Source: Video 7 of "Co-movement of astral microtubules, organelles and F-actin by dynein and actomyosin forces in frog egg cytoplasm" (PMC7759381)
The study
The authors fill thin chambers (about 20 µm deep) with actin-intact interphase Xenopus laevis egg extract, grow microtubule asters from artificial microtubule organizing centers (MTOCs, antibody-coated 2.8 µm beads), and ask how different components of the cytoplasm behave when asters move.

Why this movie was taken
It concerns the cytosol, using a small-molecule probe. The coverslip carries an antibody to the dynein adapter HOOK2, a set-up used to make asters move. The MTOC carries caged fluorescein; 395 nm light (5 s) uncages it and frees it from the bead, though some stays bound. First frames: microtubules (cyan, tubulin-Alexa Fluor 647). Next few: caged fluorescein on the MTOC. Then: fluorescein after photo-release, in false colour, with a 2D Gaussian fit that excludes the bright MTOC. The red and green lines cross at the fitted centre; the black circle is the fitted standard deviation. Plots above and at right give intensities along these lines (dots) and the fit (black curves). Clock in seconds, reading 66.4 s in the last frame; scale bar 100 µm.

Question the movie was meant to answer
How does the released fluorescein spread, and how does the centre of its cloud behave relative to the MTOC over time?

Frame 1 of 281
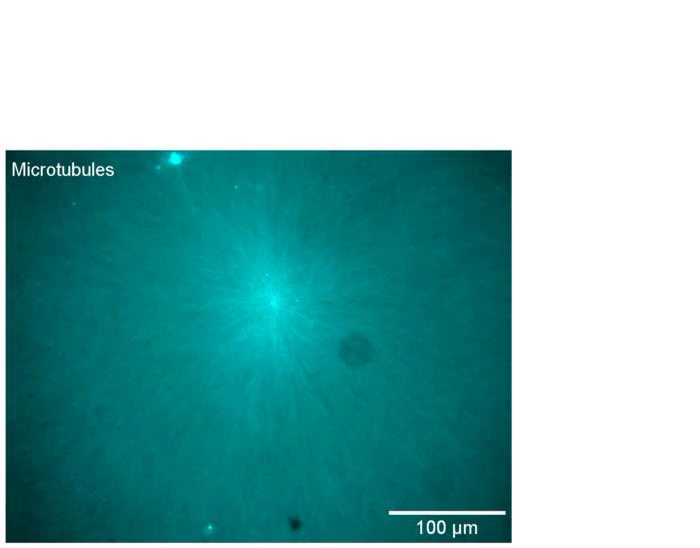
A large interphase microtubule aster has assembled around the MTOC in undiluted egg cytoplasm. Labelled tubulin is densest at the bead, and bundles radiate from it in all directions for at least 100 µm before fading into a diffuse signal that mixes outer microtubules with soluble tubulin. In work on such extracts, asters grow this large because new microtubules nucleate away from the centre as well as at it [PMC5207775], with plus ends facing outward. The mesh is threaded through ER, mitochondria, vesicles and F-actin, all bathed in cytosol.

Dynein walks toward minus ends, so dynein held on the coverslip, here recruited through HOOK2, should pull on microtubules and slide the aster. The array looks roughly radial, with no obvious sparse side or trailing wake, but a single frame cannot show whether it is moving. The dim disc beside the centre, about 30 µm across, could be a droplet in the gel, something on the glass or a shadow in the optics; whether it moves with the aster will tell.

The experiment asks whether cytosol travels with this network or slips through its pores. Fluorescein freed at the MTOC will mark small solutes: diffusion should broaden the cloud, while any flow of cytosol should carry its centre. A centre that follows the MTOC would mean co-movement; one left behind would mean the aster permeates through the fluid.

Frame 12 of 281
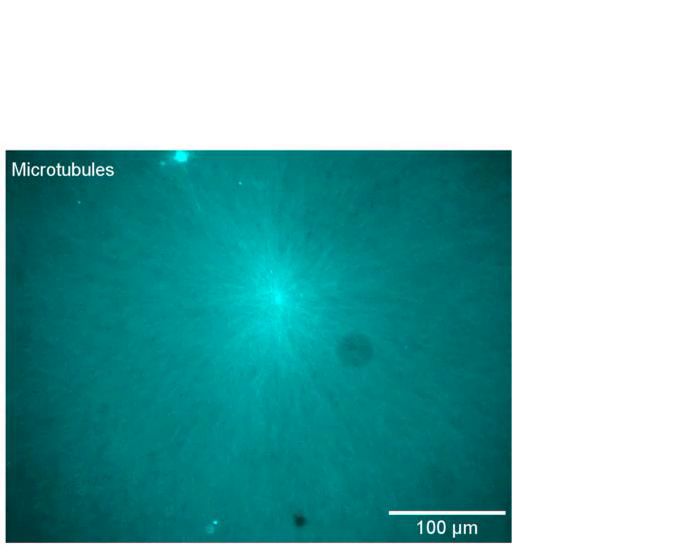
The aster is now sliding, and it carries the surrounding cytoplasm with it as a coherent body. The MTOC has advanced about 5 µm, with the radial array still centred on it. The tubulin-rich aggregate, several small inclusions and the faint microtubule texture out to the edges of the view, on every side of the bead, have shifted in nearly the same direction by about 4–6 µm. Microtubules and trapped particles thus behave like a connected gel, probably pulled by coverslip dynein acting over many microtubules; a net imbalance in those forces would set the direction.

The dim disc beside the centre stayed put while the gel slid past it, so it is not an inclusion in the cytoplasm: it is either stuck to the glass or a shadow in the optics. If the latter, stage drift remains possible.

Co-moving particles do not tell us about cytosol, because large objects can be trapped in the mesh while small solutes slip through.

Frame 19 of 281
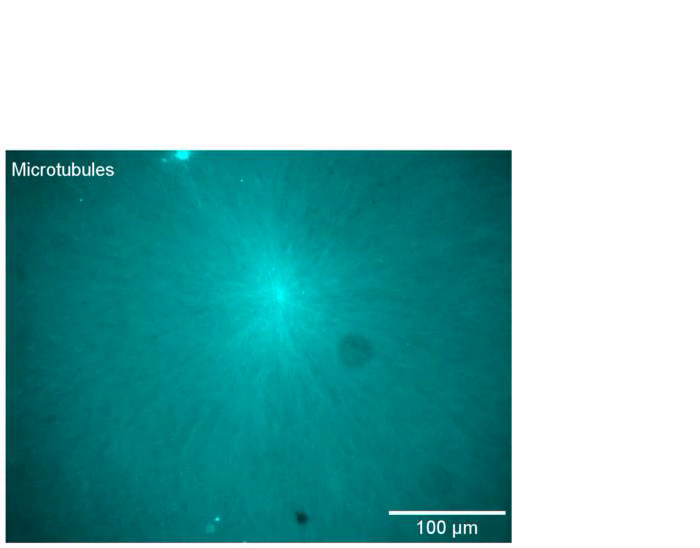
The aster keeps sliding in the same direction, and the cytoplasm around it still moves as one body. The MTOC has advanced roughly another 3 µm. Puncta within about 30 µm of it, the tubulin-rich aggregate, and inclusions more than 150 µm away all shifted by a similar amount. Their spacing is nearly unchanged and the radial array is intact, so there is no visible shear or compression; probably microtubules, together with F-actin and organelles, transmit force across the mesh. That fits pulling by coverslip dynein spread over much of the aster better than a tug at the centre alone, though bulk flow or stage drift could produce the same uniform shift.

The tubulin-poor disc again stays in place while the aster's texture shifts relative to it, and faint streaks show across it. This favours an optical shadow over a droplet embedded in the gel, so it is not a firm reference for the coverslip. The cytosol is still unmarked.

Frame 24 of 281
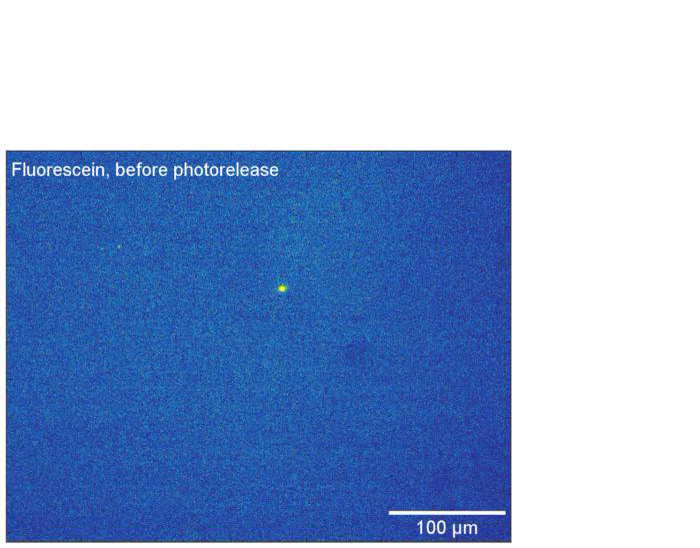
The extract has not yet been loaded with free tracer. Before photo-release, fluorescein-channel signal is concentrated on the MTOC, with no halo around it, so there is little sign of dye leaking from the bead. Caged fluorescein should be nearly dark, so the bead's signal probably comes from incomplete caging, a little early uncaging or the bead's own fluorescence. The weak background is probably autofluorescence from the extract plus uneven illumination, and it sets the baseline for the later cloud. A few faint puncta about 140 µm away may be autofluorescent particles or stray probe.

The MTOC sits about 5 µm further along its earlier path, so the aster probably kept sliding while the channel was switched, although microtubules are no longer shown. The dark disc appears in the same place in this channel too, which strengthens the case for a shadow or something fixed to the glass. Cytosol flow remains untested: this bead position is the reference from which the released cloud should start.

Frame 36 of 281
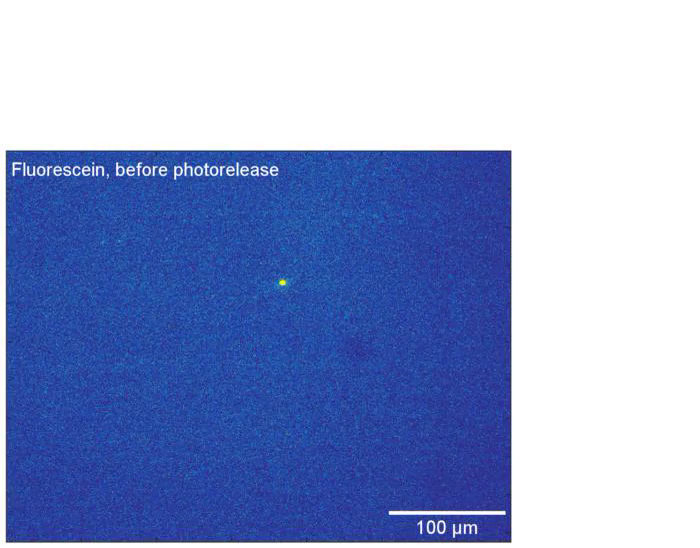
The aster is still being transported before any dye is released, but its path has bent. The MTOC moved about 5 µm in two equal steps, so there is no sign of stalling; the sideways part of its earlier diagonal slide has stopped and it now runs along one axis only. A changing balance of coverslip dynein pulls could turn it in this way. The faint puncta about 140 µm away, now fading, shifted by the same 5 µm in the same direction, keeping their spacing to the bead within about 1 µm. With microtubules unseen, they show that distant cytoplasm still moves with the centre, consistent with a connected gel, though bulk flow or stage drift remains possible.

Fluorescein signal stays confined to the bead with no spreading halo, so the caged probe is holding and imaging light is not visibly freeing it. The extract's background dims across the field, probably because autofluorescent molecules bleach with repeated exposure; falling excitation could do the same.

Because the MTOC keeps moving, the reference for the released cloud must be its position at uncaging, not an earlier one.

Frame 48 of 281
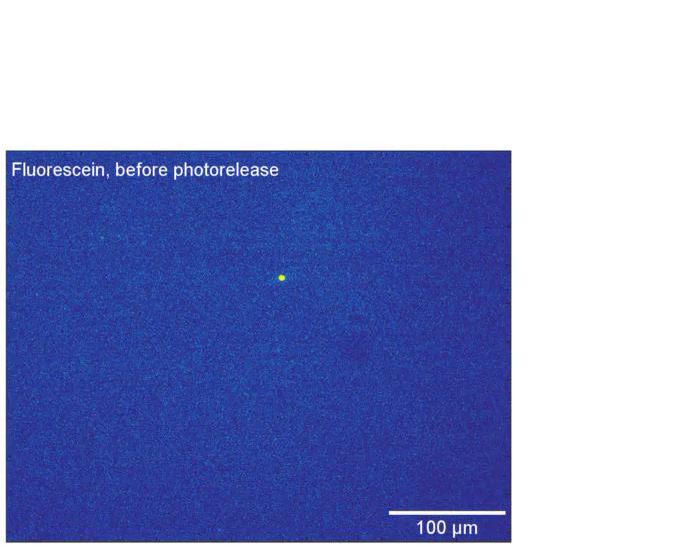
The MTOC is still being carried along the same path, advancing about 4 µm against 5 µm over the previous interval of equal length, so transport has slowed slightly but not stalled. The pull on the aster therefore seems sustained, as expected if many coverslip dyneins share the load and keep engaging microtubules as the array slides past. The brighter distant punctum, though nearly sunk into the background, keeps the same spacing from the bead, so cytoplasm about 140 µm out still keeps pace.

The caged probe still holds: signal remains on the bead, with no growing halo. That alone would not exclude a slow leak, because free fluorescein is small enough to diffuse away and dilute below detection within seconds. However, the extract's background dims slightly further, so there is no sign of free dye accumulating; continued bleaching of autofluorescence remains the likely cause. The cytosol's motion is still untested.

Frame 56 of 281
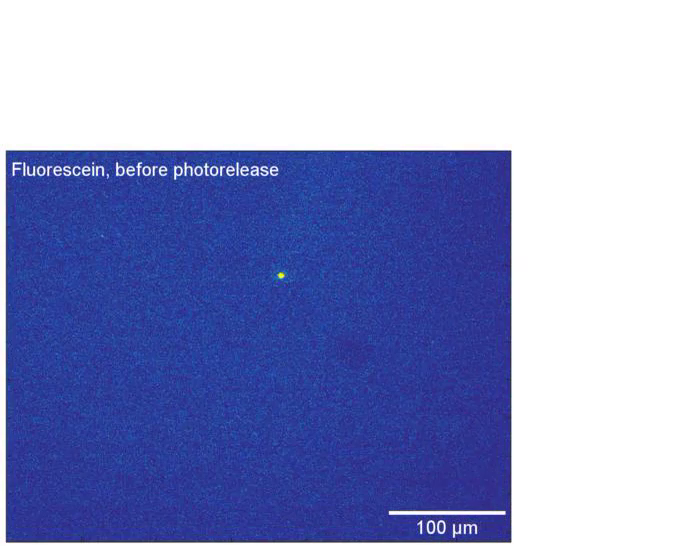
The MTOC is still being carried in the same direction, by only about 2 µm over this shorter interval. That displacement appears as a single step between otherwise repeated positions, so it fits the earlier transport and is not good evidence that the aster is slowing or that the motors move it in jerks. One faint punctum about 150 µm away, close to the noise, seems to shift by a similar amount. This weakly supports distant cytoplasm still keeping pace with the centre, though bulk flow or stage drift would look the same.

The probe remains held on the bead. The faint speckle around it is no larger than image noise and does not spread outward, so it does not indicate uncaging. No cloud of free fluorescein has formed yet, so whether cytosol moves with the aster or slips through its pores remains untested.

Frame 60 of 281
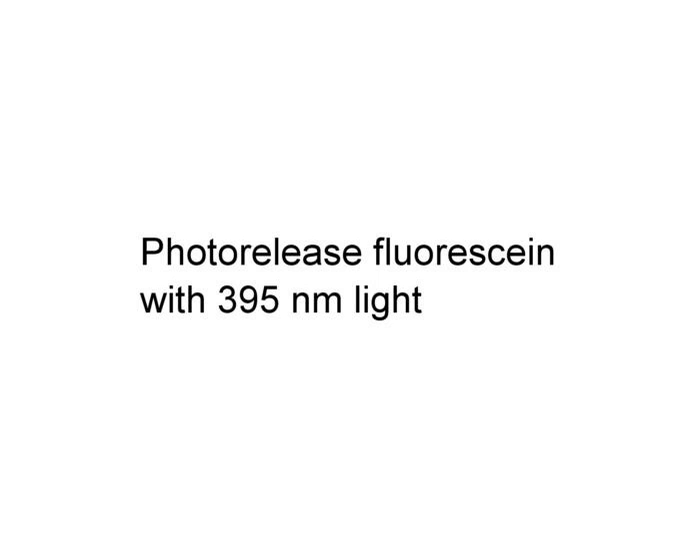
The extract is out of view here: a title card marks the 395 nm pulse, so neither uncaging nor aster movement can be seen in this interval. According to the set-up, the 5 s of light makes fluorescein bright and frees much of it from the MTOC into the cytosol, while the dye that stays bound still marks the aster centre.

Small dyes in other cytoplasms typically diffuse at tens to about 100 µm²/s. At such rates, fluorescein would probably spread tens of micrometres during the pulse and fill the 20 µm depth within seconds. The first cloud should therefore already be broad and nearly two-dimensional, not a point. If the MTOC kept moving, its release site would also be slightly smeared along the path. Any dye still leaving the bead later would pull the cloud's centre toward the MTOC and could mimic co-movement.

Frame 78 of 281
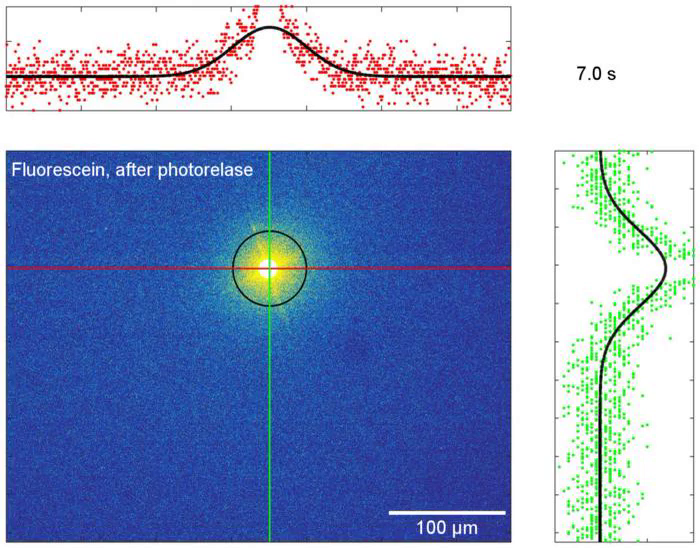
Free fluorescein is now diffusing out through the aster's cytosol, while dye still bound to the MTOC marks the aster centre. At 7.0 s the cloud is broad and nearly round, with a fitted standard deviation of about 32 µm and signal fading toward baseline roughly 80–100 µm out. That width implies a diffusion coefficient of roughly 40–110 µm²/s, depending on whether the clock starts at the beginning or the end of the 5 s pulse, as expected for a small solute. Microtubules, organelles and F-actin therefore do not trap the dye, and the cloud's roundness shows no strong guidance along one axis.

The aster kept moving while out of view: the MTOC lies about 13 µm from where it was last seen, mostly sideways to its earlier heading, so the aster was turning. The two distant puncta made the same shift, so the gel out to about 140 µm turned with it.

Near the bead, intensity rises more sharply than the Gaussian fit, probably from glare off bound dye, perhaps with some continuing release.

The cloud's centre lies within about 2 µm of the MTOC. This early match mainly reflects their shared origin; free diffusion is symmetric, so only later tracking of both can show whether cytosol is carried along.

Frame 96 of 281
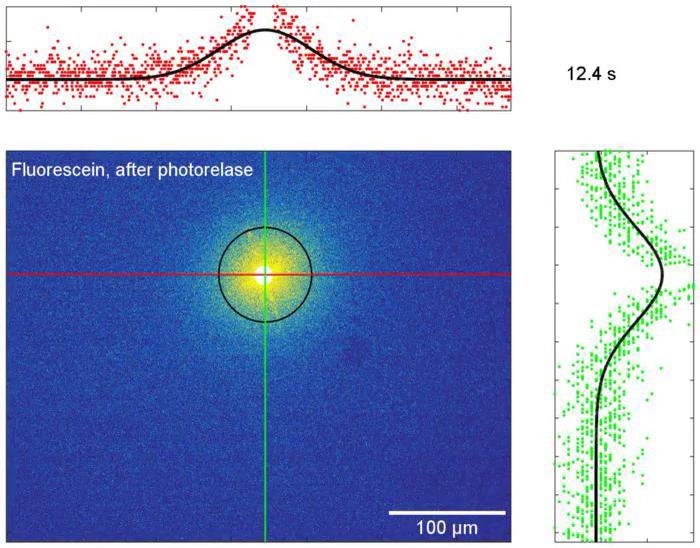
The aster has doubled back, and its cytosol is moving with it even as fluorescein diffuses through. After sliding the other way before release, the MTOC advanced about 6–7 µm from 7.0 to 12.4 s, roughly 1.2 µm/s, close to dynein's known speed of about 1 µm/s. In another movie of this coverslip-dynein set-up, an aster circles with a period of about a minute, so this turn probably belongs to such an oscillation. The cloud's centre shifted by the same distance in the same direction, staying within about 2 µm of the bead. Dye spreading in still fluid would have fallen some 6 µm further behind, so the mesh probably drags its fluid along rather than letting it slip through the pores.

The cloud stays round while its standard deviation grows from about 32 to 40 µm, giving an apparent diffusion coefficient near 55 µm²/s without relying on the clock's zero.

One caution: the fitted peak barely falls, although a fixed amount of dye spreading this much should dim by over a third. If the plots share one scale, the MTOC is probably still releasing dye, which would hold the centre near the bead and slow the apparent broadening.

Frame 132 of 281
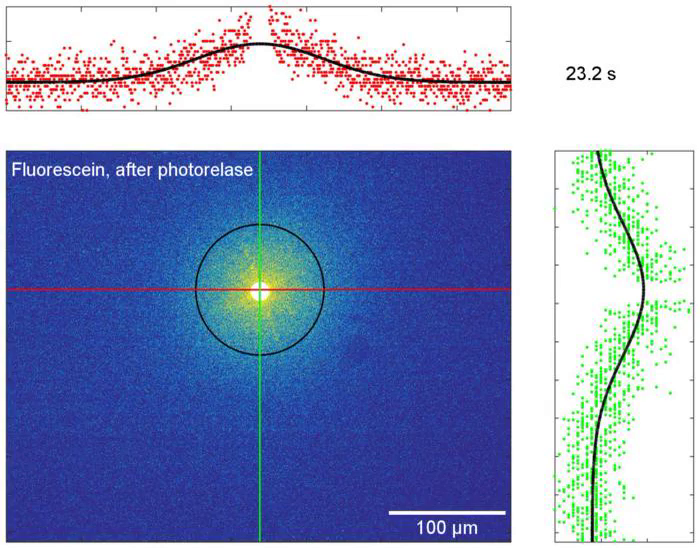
The aster keeps carrying its cytosol along, even though fluorescein moves freely through the mesh. Between 12.4 and 23.2 s the MTOC travelled about 15 µm at a steady 1.3–1.4 µm/s, and the cloud's centre travelled about 14 µm the same way, staying within roughly 2 µm. Any slip is therefore small, near the fit's likely precision.

The cloud remains round as its standard deviation grows from 40 to about 55 µm, an apparent diffusion coefficient near 70 µm²/s. Individual solutes thus wander tens of micrometres while the fluid drifts as a body, probably because narrow pores make bulk flow past the network costly without blocking diffusion.

The fitted peak falls by only about a quarter, where a fixed amount of dye should halve, so release probably continues. However, about 50% added dye would shift the centre only a few micrometres in still fluid, so my earlier worry that release could explain the match weakens. Glare biasing the fit, or stage drift, remains possible.

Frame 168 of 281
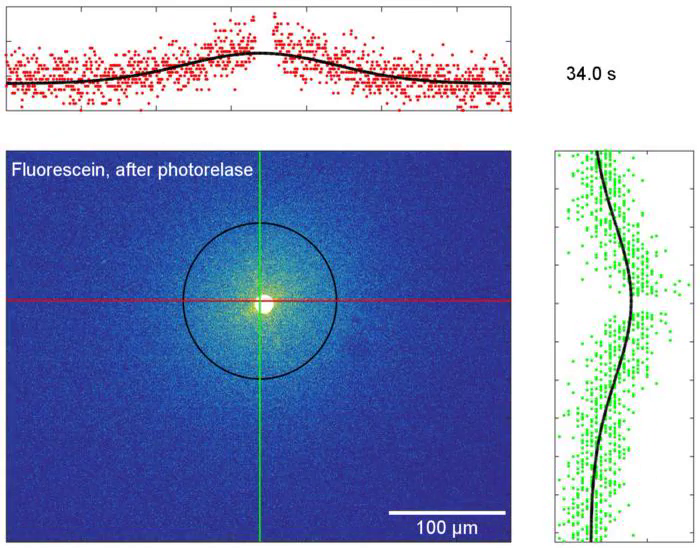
The cytosol is still mostly carried by the aster, and a small lag appears in the fit. From 23.2 to 34.0 s the MTOC moved about 12 µm (1.1 µm/s), while the fluorescein cloud's fitted centre moved about 10 µm. Their separation grew from about 2 to 6 µm, mostly because the bead began to turn sideways by about 5 µm and the fitted centre did not. In still fluid the gap would have widened by nearly the whole 12 µm, so co-movement still dominates.

Two puncta 140–155 µm out keep their spacing to the bead within about 2 µm, so that part of the outer gel is turning with the aster and not holding the dye back. The lag could be slight permeation of fluid through the mesh, but the extract's background is uneven, and allowing for it leaves a gap of 4 µm or less. Bias in the flattening fit is therefore the likelier source of much of it.

The cloud stays round as its standard deviation rises from about 56 to 67 µm, giving an apparent diffusion coefficient near 60 µm²/s. Its fitted peak falls by about a fifth, against roughly 30% expected without new dye, so late release is probably weakening and does less to hold the centre at the bead.

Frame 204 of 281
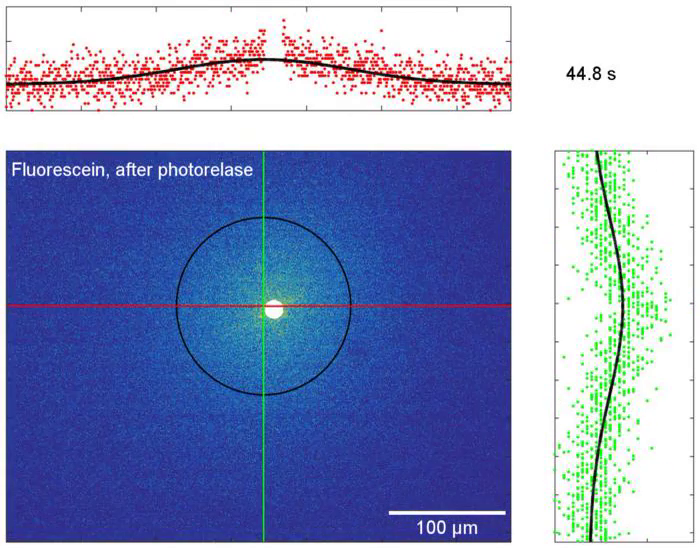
The aster is turning the corner, and the cytosol appears to follow it less completely. From 34.0 to 44.8 s the MTOC moved about 9 µm (0.8–0.9 µm/s). It ran sideways while its advance along the main axis faded to almost nothing by the end, probably because the balance of dynein pulls shifted. The fluorescein cloud's fitted centre moved about 5–6 µm, so their separation rose from about 6 to 9–10 µm. In still fluid it would have approached 14–15 µm. Most of the new lag is sideways: the fitted centre follows the earlier heading better than the turn.

The puncta 140–155 µm away make the whole turn with the bead, so outer gel that fails to share the motion is an unlikely cause. Permeation through the mesh could still contribute. However, the dye is now so flat that the uneven background of the extract matters, and allowing for it leaves a gap of about 5 µm or less, so most of the new lag may be fit bias.

The cloud stays round as its standard deviation grows from about 67 to 76 µm, again near 60 µm²/s. Its fitted peak falls by about a fifth, close to the 23% expected for fixed dye, so late release now contributes little to the cloud's continued advance.

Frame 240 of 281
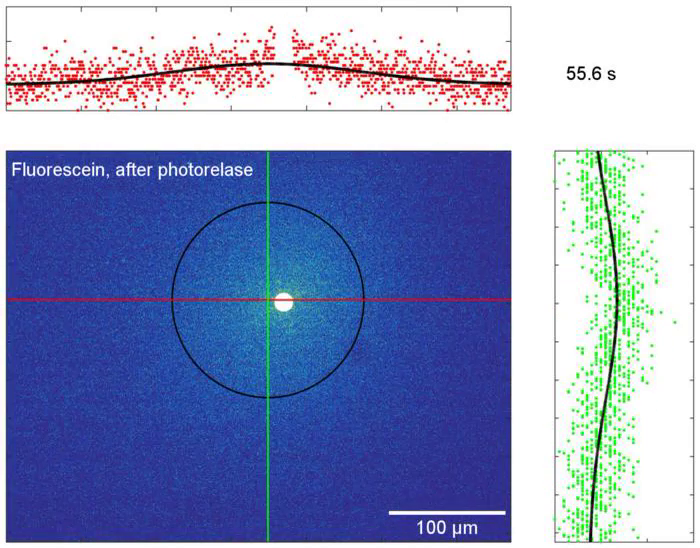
The aster has reversed along its main axis, and the fluorescein cloud has turned back with it. From 44.8 to 55.6 s the MTOC moved about 10–11 µm (1 µm/s), sideways at first, then increasingly back the way it had come before the turn. The path is a smooth curve, as coverslip dyneins pulling in shifting balance could produce; in another movie of this set-up an aster circles in about a minute.

Along the main axis the cloud's fitted centre reversed by about 5 µm against the bead's 6, so the cytosol follows even the reversal. Sideways it covered less than half the distance, and the gap widened from 9–10 to 14 µm; in still fluid it would have reached 17–18 µm. Simple permeation through an isotropic mesh should reduce both directions similarly, and the puncta 140–155 µm out moved sideways fully with the bead. The extract's background slopes the right way to pull a flat fit to the trailing side, and allowing for it leaves a gap of roughly 4–6 µm or less. The brightest dye still surrounds the MTOC, though glare may contribute.

The cloud's standard deviation grew from 76 to about 83 µm (apparent diffusion about 55 µm²/s). Its fitted peak fell by nearly a fifth, as expected for fixed dye, so late release remains minor.

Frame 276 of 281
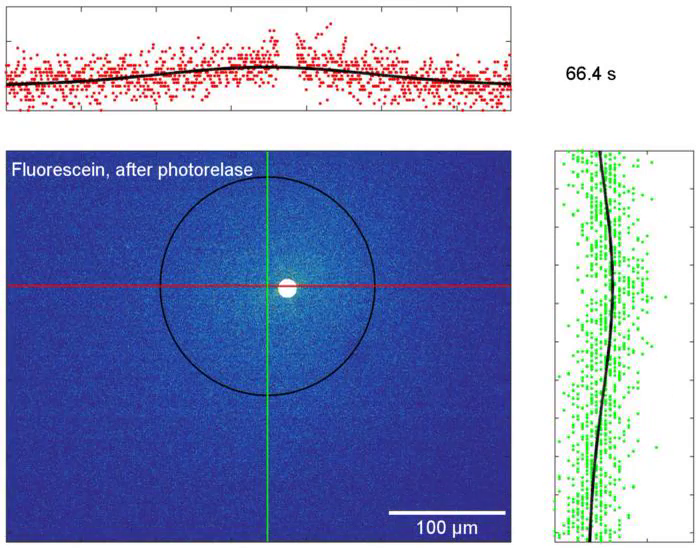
The aster keeps carrying its cytosol along, now running back opposite to the heading it held before 34 s. From 55.6 to 66.4 s the MTOC moved about 12–13 µm (1.2 µm/s), almost all of it along this return leg, and the fluorescein cloud's centre moved 12 µm the same way. The fitted gap still grew from about 14 to 17 µm, because the bead crept another 3–4 µm sideways while the fitted centre did not. A leaky mesh should slip along the direction of travel too, so permeation is a poor explanation of this lag. Outer gel that stayed behind is also unlikely, because the puncta 140–155 µm away keep their spacing to the bead within 2–3 µm even after the whole turn. Uneven background under a very flat cloud fits best: allowing for it leaves a gap of roughly 2–6 µm, though the correction is rough. Stage drift could still add to the shared motion.

The cloud's standard deviation rose from about 83 to 93 µm, an apparent diffusion coefficient near 80 µm²/s. That apparent speed-up is probably fit bias, as the faint tails now run past the field's edge. After roughly 60–65 µm of curved bead travel since 7.0 s, which leaves it only about 25 µm from where it was then, solutes have dispersed widely while the fluid has largely moved with the network.

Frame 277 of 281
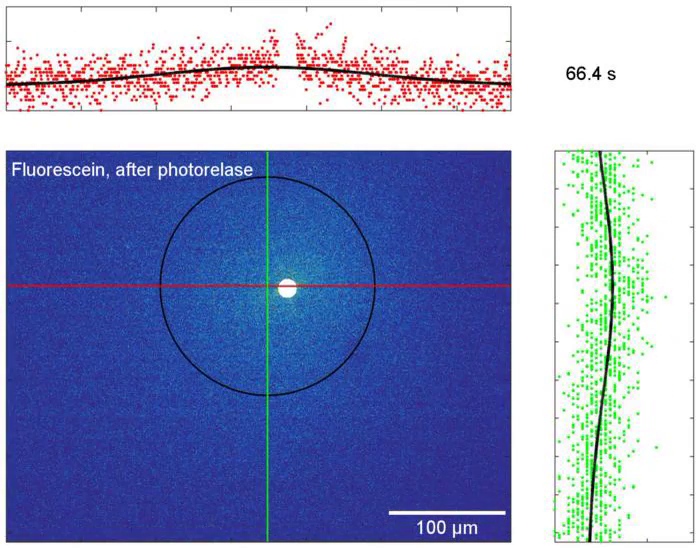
The system shows no new step here: the clock still reads 66.4 s, and the MTOC, fluorescein cloud and fit are unchanged. This is the same time point shown again, so it does not mean that the aster has stopped or that diffusion has ended.

The final state still supports cytosol largely moving with the aster, but less strongly than the path length suggests. The bead travelled roughly 60–65 µm along a curve that doubled back, ending about 25 µm from its place at 7.0 s. The cloud's fitted centre ended about 15 µm from where it began and about 17 µm from the MTOC, almost all of that sideways. The small gap along the main axis, about 2 µm, is weak evidence alone, because a return leg can cancel earlier slip. Fluorescein left in still fluid would have stayed near its release site, displaced less than 10 µm even allowing for dye added later.

The remaining dye is brightest around the bead, above the fit, so the broad Gaussian on an uneven background probably overstates the sideways lag, although glare from bound dye could contribute. Without a fixed coverslip mark, stage drift cannot be excluded as part of the shared motion.

